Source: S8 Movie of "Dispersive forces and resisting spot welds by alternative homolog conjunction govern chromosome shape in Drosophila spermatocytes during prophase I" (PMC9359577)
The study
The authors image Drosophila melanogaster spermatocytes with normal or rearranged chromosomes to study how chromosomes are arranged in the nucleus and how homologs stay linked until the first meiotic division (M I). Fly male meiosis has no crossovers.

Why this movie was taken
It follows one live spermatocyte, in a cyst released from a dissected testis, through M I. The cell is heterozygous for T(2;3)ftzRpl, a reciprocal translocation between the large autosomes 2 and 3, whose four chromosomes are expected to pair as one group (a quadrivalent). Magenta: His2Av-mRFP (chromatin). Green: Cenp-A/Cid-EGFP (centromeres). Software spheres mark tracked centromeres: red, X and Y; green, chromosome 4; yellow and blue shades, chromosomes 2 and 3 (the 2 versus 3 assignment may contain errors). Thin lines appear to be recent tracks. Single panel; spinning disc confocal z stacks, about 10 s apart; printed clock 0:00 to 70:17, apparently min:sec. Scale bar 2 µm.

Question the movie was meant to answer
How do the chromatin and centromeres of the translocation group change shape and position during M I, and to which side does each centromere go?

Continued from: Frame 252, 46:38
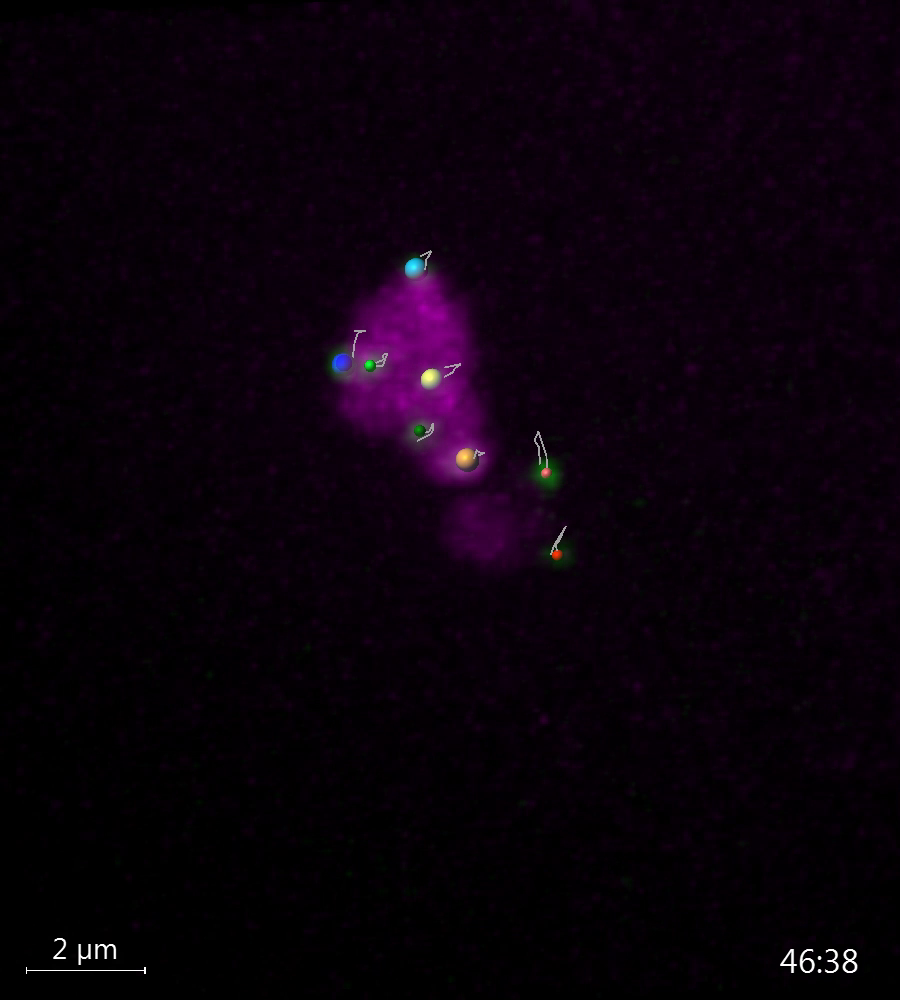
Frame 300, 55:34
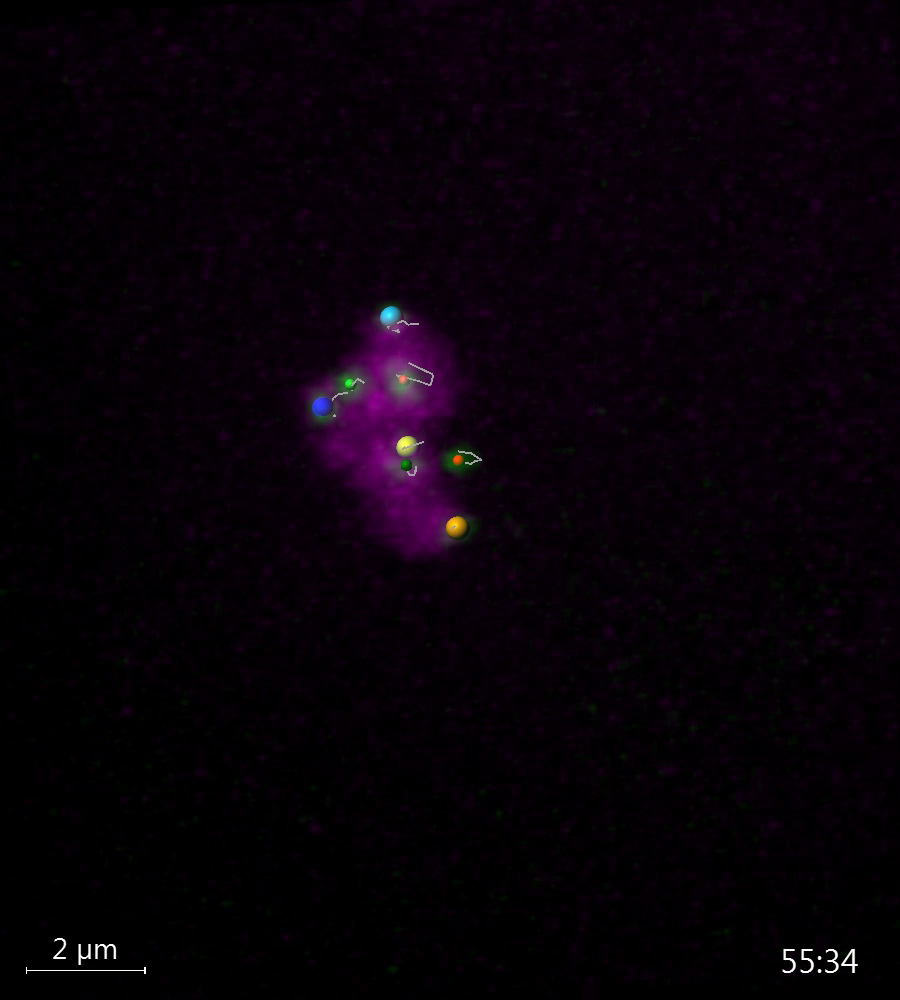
The spermatocyte is bringing its chromosomes into a common, metaphase I-like arrangement, as the X–Y pair joins the quadrivalent. Until 49:37 the X and Y centromeres stay outside it. Between then and 51:06 both move quickly alongside it, and their faint chromatin mass stops being distinct; by 55:34 each has travelled about 2.5 µm. They move as a pair, suggesting congression with the X–Y linkage intact, although part of the shift is drift shared by all centromeres.

The X and Y centromeres settle about 1.6 µm apart along the quadrivalent's long axis. The fourth-chromosome centromeres lie almost parallel, about 1.7 µm apart, one beside each half of the quadrivalent. Three groups sharing one direction strengthens the case that this is the spindle axis and that the X–Y and fourth-chromosome bivalents are becoming bioriented.

The quadrivalent is less clearly balanced. Its outermost 2/3 centromeres spread modestly, from 3.3 to 3.7 µm, and two centromeres sit toward one end. Only one sits at the other end, because its shade-matched partner stays near the middle, about equally far (1.5–1.6 µm) from it and from the opposite pair. Positions alone therefore favour neither a two-against-two nor a three-against-one outcome. No homologs have separated, so linkage appears to hold.

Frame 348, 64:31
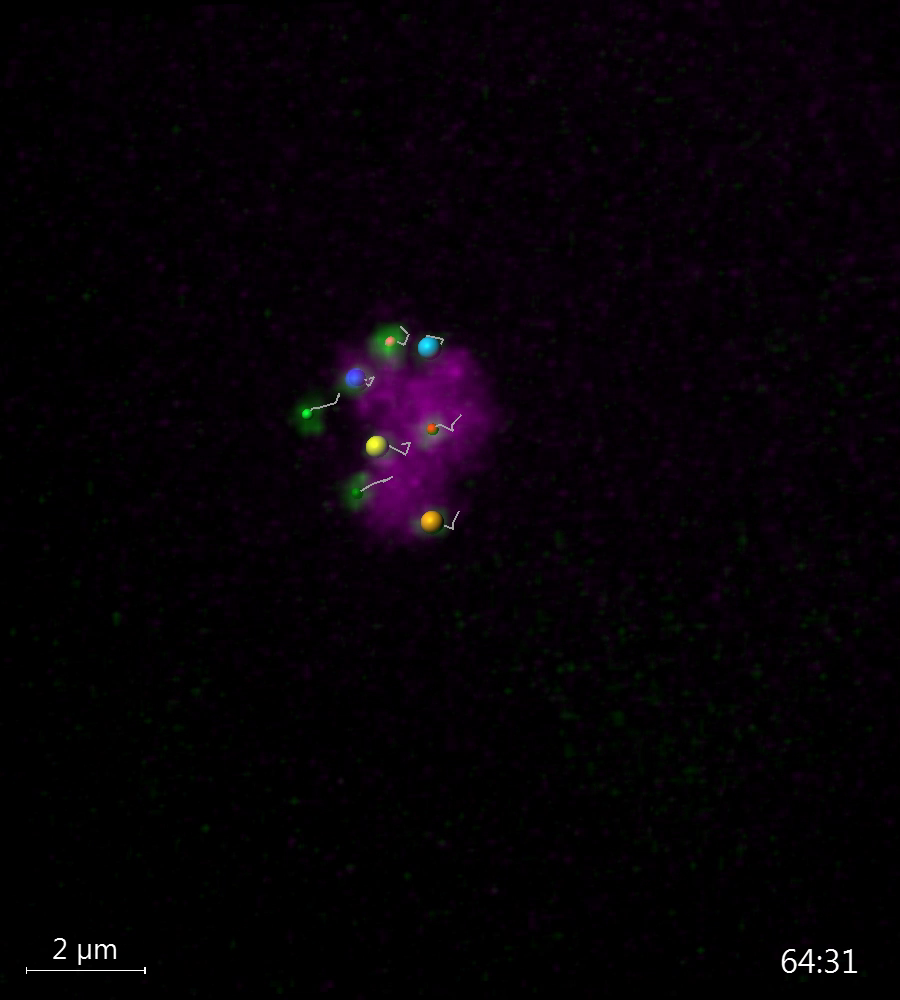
The spermatocyte holds its metaphase I-like arrangement, with opposing forces apparently balanced by intact homolog linkage. The X–Y pair stays about 1.6–1.9 µm apart along the shared axis, and the fourth-chromosome pair about 1.3–1.8 µm, roughly parallel to it, so both keep the same sides. Within the quadrivalent, the two centromeres at one end draw together, from about 1.9 to 1.3 µm. The midway 2/3 centromere shifts slightly toward them: by 64:31 it is about 1.2 µm from the nearer one but still 1.6 µm from its shade-matched partner. The grouping now leans toward three against one, but the shift is small and attachment is not shown.

The quadrivalent itself is not rigidly stretched. Its outermost centromeres reach about 3.9 µm apart at 58:33, then close gradually to 2.9 µm as its chromatin becomes shorter and rounder. Because the X–Y and fourth-chromosome spacings do not shrink with it, whole-spindle tilt is an unlikely explanation; fluctuating tension or tilt of the quadrivalent alone is more plausible.

The X–Y pair also slides up to about 0.9 µm, relative to the quadrivalent's middle, toward the end with two centromeres. After 63:01, both fourth-chromosome centromeres move sideways together beyond the chromatin edge, partly with drift of the other centromeres. Their shared movement suggests a bivalent repositioning around the spindle, not anaphase.

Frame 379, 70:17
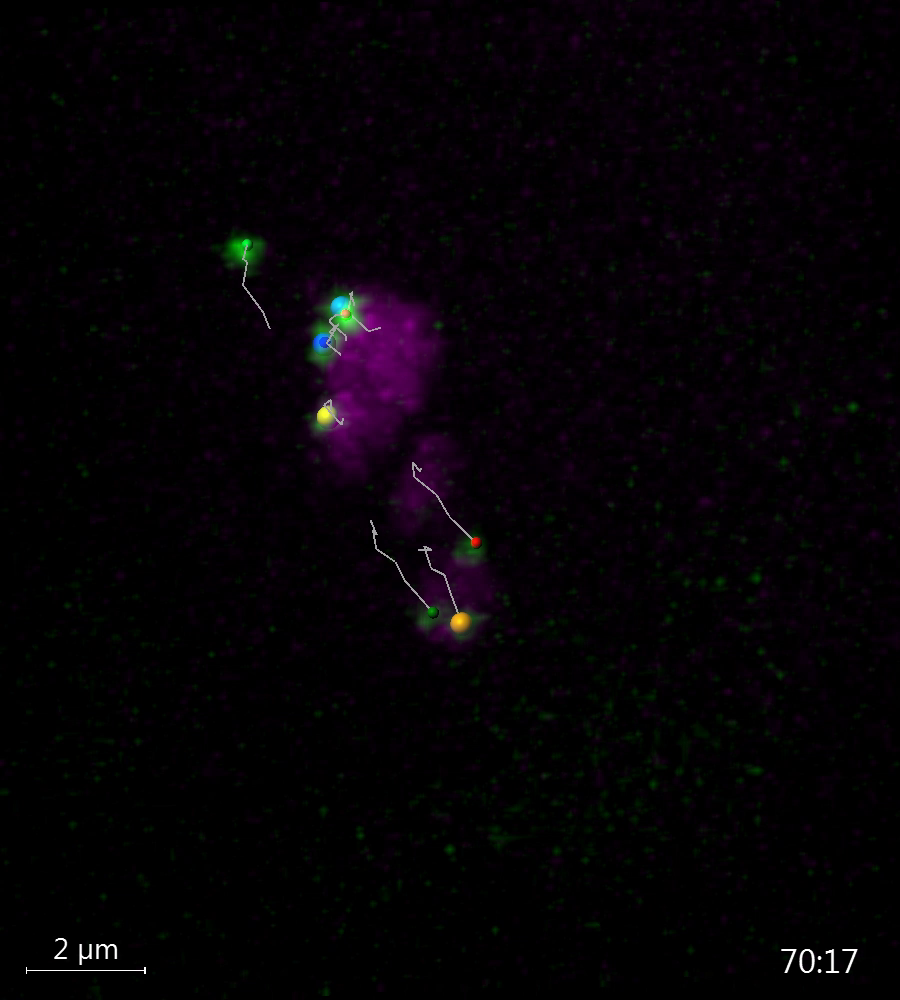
The spermatocyte enters anaphase I, and its translocation group divides three against one, not two against two. Linkage holds until about 68 min, but the imbalance builds beforehand: the midway 2/3 centromere moves nearer the pair at one end, and its distance from its shade-matched partner grows from 1.6 to about 2.0 µm by 68:25. The chromatin then lengthens and thins between them. By 69:21 the lone 2/3 centromere is drawing away with a small His2Av mass, and the bridge has nearly faded by 69:43. In the last minute it moves about 1.4 µm poleward with one sex-chromosome and one fourth-chromosome centromere. Its former partner stays about 1.2 µm from the opposite pair, within the large chromatin mass, and ends about 4.1 µm from it. The minority side carries only about a fifth to a quarter of the separated chromatin signal, which fits a single large autosome.

The X–Y and fourth-chromosome pairs separate at the same time, to about 4.4 and 6.9 µm, so disjunction works for these bivalents. Other work shows that separase cleaves UNO to release homologs [PMC7529252]. The centromere left with the majority was probably attached to that pole, or to both. Unless it moves later, both daughters will be aneuploid.

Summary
In fly males, a conjunction complex rather than crossovers links homologs and resists spindle pull until separase acts at anaphase. At 0:00, in prophase I, the four 2/3 centromeres frame one diffuse chromatin territory, as expected for a quadrivalent. Their spacing shifts, but they remain around that territory. By about 25 min the chromatin has condensed into a frame with a centromere at each corner, and between about 22 and 27 min free nuclear His2Av disperses. From 27 to 35 min, probable kinetochore–microtubule attachment pulls the centromeres individually while the group compacts, turns and hops as one body. At 35–36 min two centromeres jump more than 2 µm, leaving a loose two-against-two grouping. It lasts only until about 40 min, when one centromere slips back to the middle of the group and stays there. The X–Y and fourth-chromosome pairs line up along the same axis by 55:34, and linkage holds under fluctuating tension until about 68 min. Before that, the middle centromere edges toward the end that already has two. By 69:21 one 2/3 centromere is drawing away from the quadrivalent. At 70:17 it moves poleward with one sex-chromosome and one fourth-chromosome centromere, while the other three 2/3 centromeres stay with the larger mass.

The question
The movie answers this partly. It shows the shape changes well: an open territory (0:00), a four-cornered frame (24:54), a compact mass (34:45), an elongated metaphase-like group (55:34) and unequal masses (70:17). Centromere position is three against one at 70:17, and the minority side carries only about a fifth to a quarter of the chromatin signal, while the X from the Y and the two fourths separate one to each side. This supports 3:1 segregation, rather than alternate or adjacent 2:2. However, the movie stops early in anaphase, and the third majority-side centromere still lags, so its final pole is unproven. Spindle poles are unlabelled, depth is projected and 2 versus 3 identities may be wrong; the three-against-one count itself does not depend on those identities.

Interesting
1. The lagging 2/3 centromere sat near the middle of the group from about 40 min, almost 30 min before anaphase, while its shade-matched partner sat at the end. In another cell of this genotype that divided 2:2, metaphase partners stayed within about 1.5 µm and the two pairs stayed apart. The middle centromere may have been attached to the majority pole or to both poles, so anaphase began without clear 2:2 balance. Confidence is good in the position, moderate in the cause. Labelled microtubules, poles and Mad2 or BubR1 would test attachment and checkpoint signalling.

2. In the last minute the lone 2/3 centromere moved about 1.4 µm, while the other three moved about 0.3–0.7 µm. The majority-side fourth-chromosome centromere moved about 1.4 µm toward its own pole in the same minute, so whole-spindle drift does not explain the asymmetry. Greater drag, residual linkage or opposing attachment could hold the larger mass back. Confidence in the asymmetry is good, in its cause low. Tracking poles, imaging UNO or MNM and laser-cutting spindle fibres would help.

3. Both fourth-chromosome centromeres left the X–Y neighbourhood, reached the quadrivalent, then disjoined, with one well ahead of its side's 2/3 centromeres at 70:17. This suggests a flexibly linked bivalent that congresses separately. Confidence is moderate, because the connecting chromatin was not resolved. A fourth-chromosome DNA label, with and without Teflon, would test this.

